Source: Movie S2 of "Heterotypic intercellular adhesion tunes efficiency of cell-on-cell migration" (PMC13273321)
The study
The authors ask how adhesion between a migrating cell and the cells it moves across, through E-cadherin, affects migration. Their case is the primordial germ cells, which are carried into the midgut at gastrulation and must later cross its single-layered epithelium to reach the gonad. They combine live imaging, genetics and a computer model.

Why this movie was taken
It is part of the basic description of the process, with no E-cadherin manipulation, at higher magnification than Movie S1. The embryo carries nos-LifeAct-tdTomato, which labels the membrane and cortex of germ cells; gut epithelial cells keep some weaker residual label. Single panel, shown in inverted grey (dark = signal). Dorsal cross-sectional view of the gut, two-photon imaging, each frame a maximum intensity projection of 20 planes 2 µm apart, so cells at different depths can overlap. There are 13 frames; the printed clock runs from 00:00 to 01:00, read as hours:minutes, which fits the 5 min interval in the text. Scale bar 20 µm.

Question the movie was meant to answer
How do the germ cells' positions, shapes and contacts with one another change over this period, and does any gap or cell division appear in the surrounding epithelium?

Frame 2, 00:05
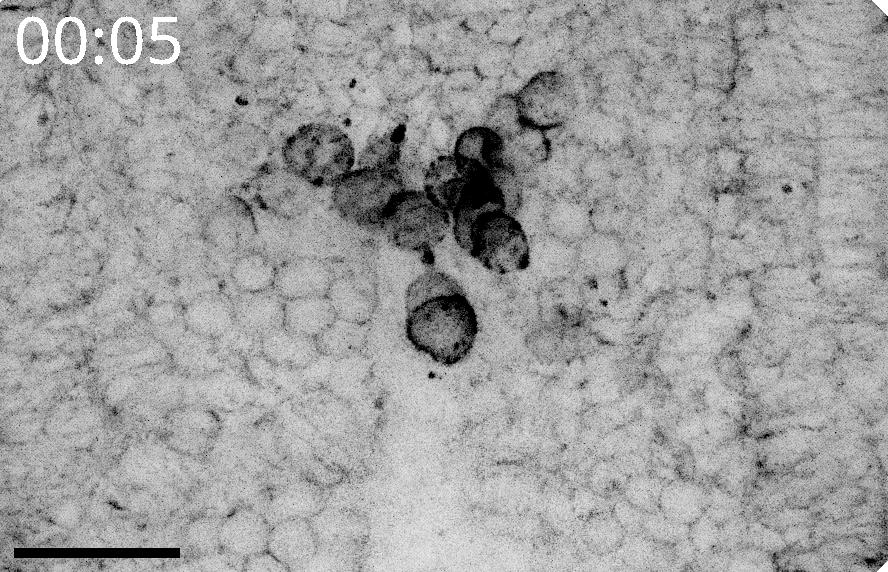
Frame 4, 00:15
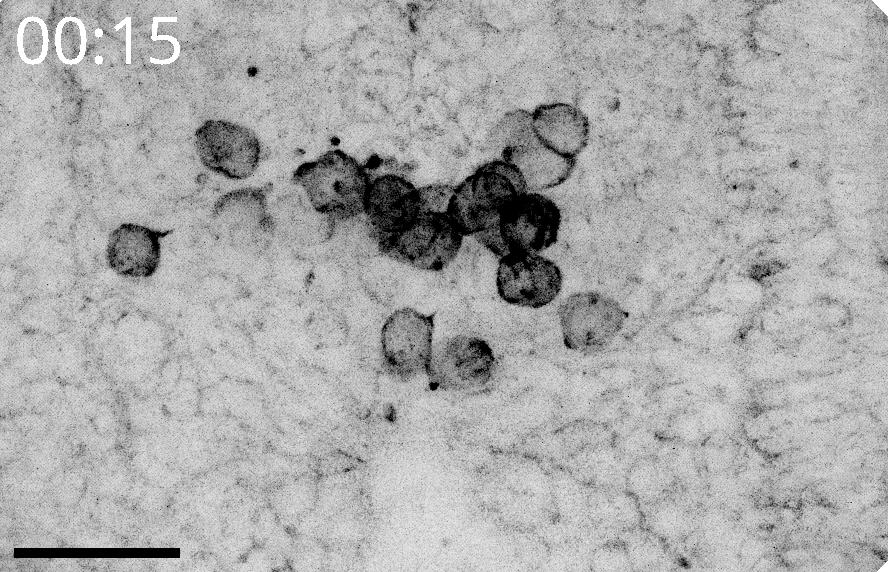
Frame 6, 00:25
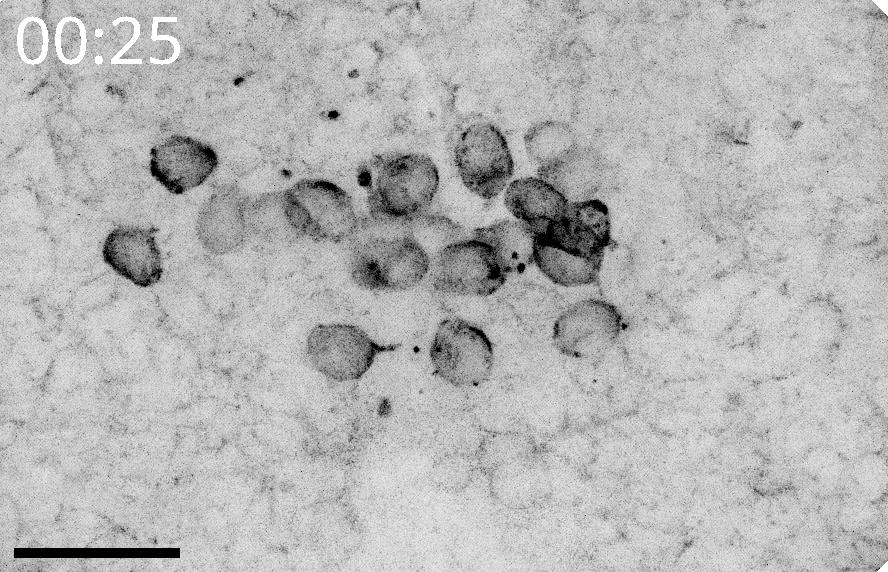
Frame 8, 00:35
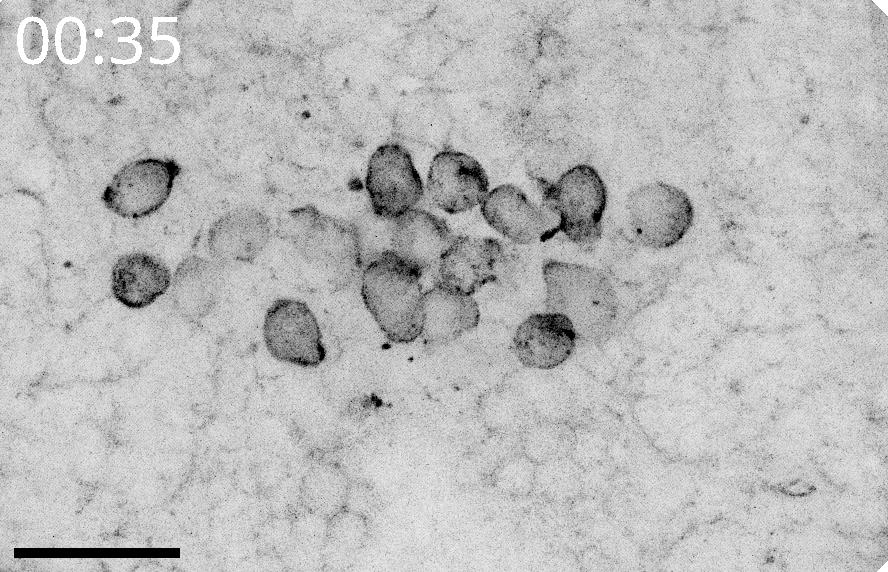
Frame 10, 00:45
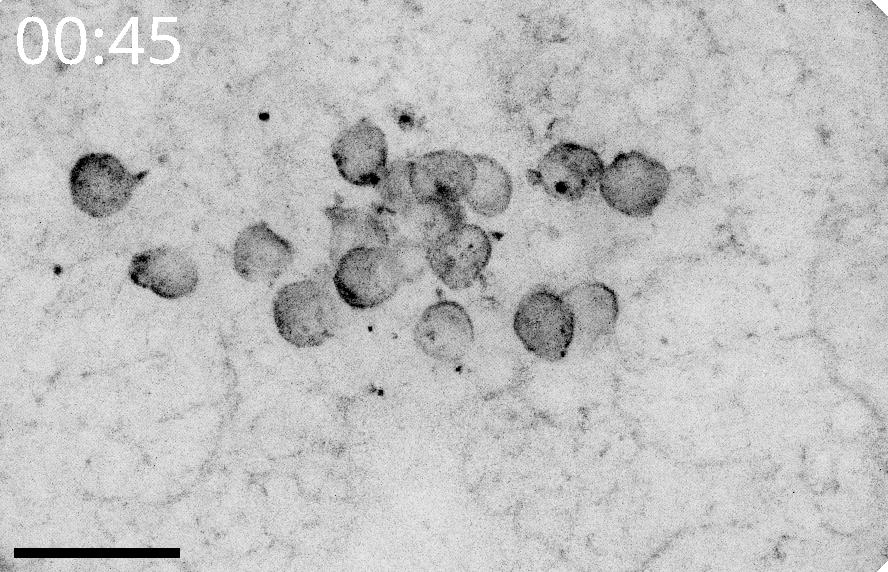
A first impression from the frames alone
The actin-rich rear points toward the last partner's former place, not toward the cluster centre. Seen: at 00:25 the tail points sideways to the partner although most of the cluster lies above. At 00:35 the remaining knob sits on the side facing the partner's old position and away from the core, although the partner has probably moved back into the core. The cell moves roughly opposite to the knob. Known: Tre1 is reported to orient germ-cell rears toward the cluster centre. Inference: in this cell the last broken contact may set or maintain the rear for about 10 min, a local adhesion memory that could explain why cells disperse in different directions.

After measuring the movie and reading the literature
A freed germ cell's tail predates final release
In one fly germ cell, an actin-rich tail points away from the centre of the old cluster after the cell breaks free, but it was already there, pointing elsewhere, while the last partner was still touching, so the break did not create it; whether the old contact later steers the tail cannot be told.

Untested first: no movie here allows the rear to be compared with the last contact over many separations, in depth, or with myosin or Rho1 markers. Everything about the last contact rests on one cell and one separation.

The reader saw a bright actin knob on a freed germ cell pointing to where its last neighbour had been, not to the cluster, and proposed a short memory of the broken contact.

The knob is real. In 5 of 5 frames (5-9) it points 48 to 74 degrees from the cluster centroid in projection. But in frame 4, with the partner still touching, a tail is already present, 66 degrees off the partner and only 35 off the centroid. One frame earlier a thin strand joins the upper cell of the pair to a dark knob on the main cluster. So losing the partner did not create this rear; an earlier tether to the cluster is the likelier source, if the cell is identified correctly between frames 3 and 4.

What guides the knob afterwards is not settled. Across frames 5 to 9 its mean error is 14 degrees to the reverse of the previous step, 16 to the release point and 14 to the partner's frame-6 place. These tie, because a cell leaving a partner moves away from it. The reverse of the next step fits worse, up to 178 degrees when the cell nearly stops. The knob swings from 46 to -40 degrees as the path bends.

Across four cells of this movie chosen for visible knobs, the knob is within 45 degrees of the reverse previous step in 14 of 17 cell-frames, but of the reverse next step in only 10 of 18, and of the centroid in 6 of 19. The upper-left cell fits the centroid in 5 of 5; the lower-left and lower-right cells in 0 of 8. In Movie S3 one cell points off-centre in 5 of 5 frames; its motion was not measured. Pointing off-centre is therefore not special to this cell, but neither is it universal.

Published work already covers the kind of event. Lin and colleagues described actin foci as last tethers that become trailing tails, with E-cadherin kept at the rear; rear contractility and cortical flow maintain polarity. The source paper's Figs 1 and 4, Fig. S1 and the text read do not treat tail direction.

I judge this an instance of the known trailing tail, about 65% likely. The idea that the last contact sets the rear is contradicted in this one case; that it steers an existing rear is possible and untested.

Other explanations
1. Last broken contact sets the rear: about 5%; the tail precedes the break and is 66-78 deg off (frame 4). Last contact maintains or steers an existing rear: about 13%; frames 5-9 stay within 22 deg of the release point in 5 of 5 frames, so this weaker form is not excluded. It has no support beyond a fit that reverse motion matches equally.
2. Rear keeps pointing to the cluster centroid (Tre1 cue): about 4% after release for this cell (error 48-74). Over the four S2 cells the knob was within 45 deg of the centroid in 6 of 19 cell-frames: left 1/6, upper left 5/5, lower left 0/5, lower right 0/3. So the upper-left cell does fit this rule, and the cue may set the rear at the start (35 deg at frame 4).
3. Knob held by a hidden cell, debris or epithelial tether: about 8%. A dark particle lies in the gap, but the frame-6 tail ends short of it; depth is missing.
4. Projection or seeding artefact: about 5%. Against: isolated cell, outward tip, consecutive frames.

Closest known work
Nearest: PMC7479147 (Lin, Luo, Lehmann 2020; opened). Same cells and LifeAct label: F-actin foci at the posterior are the last tether between germ cells, then are "tugged off" and "incorporated into trailing tails" or snapped off; E-cadherin remains at the rear after detachment; Tre1 orients an intrinsic rear radially. What is left as new here is small: in one released cell, the angle of that tail over 25 min, turning away from the cluster centroid. In passages read I found no such angle against the last partner.
PMC9473612 (opened): rear-enriched myosin/RhoGEF2 and retrograde cortical flow in migrating germ cells; no contact-history test in passages read.
PMC7588466 (opened): zebrafish germ cells, E-cadherin reinforces the front-rear axis; different organism, concerns the front.
PMC13273321 (source, opened).
Searches on contact-loss memory gave no matching germ-cell paper.

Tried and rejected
Automatic masks and radial profiles: neighbours merged in frames 4, 5, 9, 10 and some body masks failed, so angles come from hand-seeded, peak-snapped points, and the four S2 cells were chosen because knobs were visible (selection). First drift script crashed; template matching recovered an imposed shift exactly, but real patch correlations were modest (mostly 0.2-0.7) and patches containing germ cells were ignored. Peak at upper left f9 (193) was below its ring median (208), so that knob is weak by this measure. My first draft said knobs trail the step "whatever the direction of the cluster" and that misses were at small steps; the counts do not carry either, and both are withdrawn.

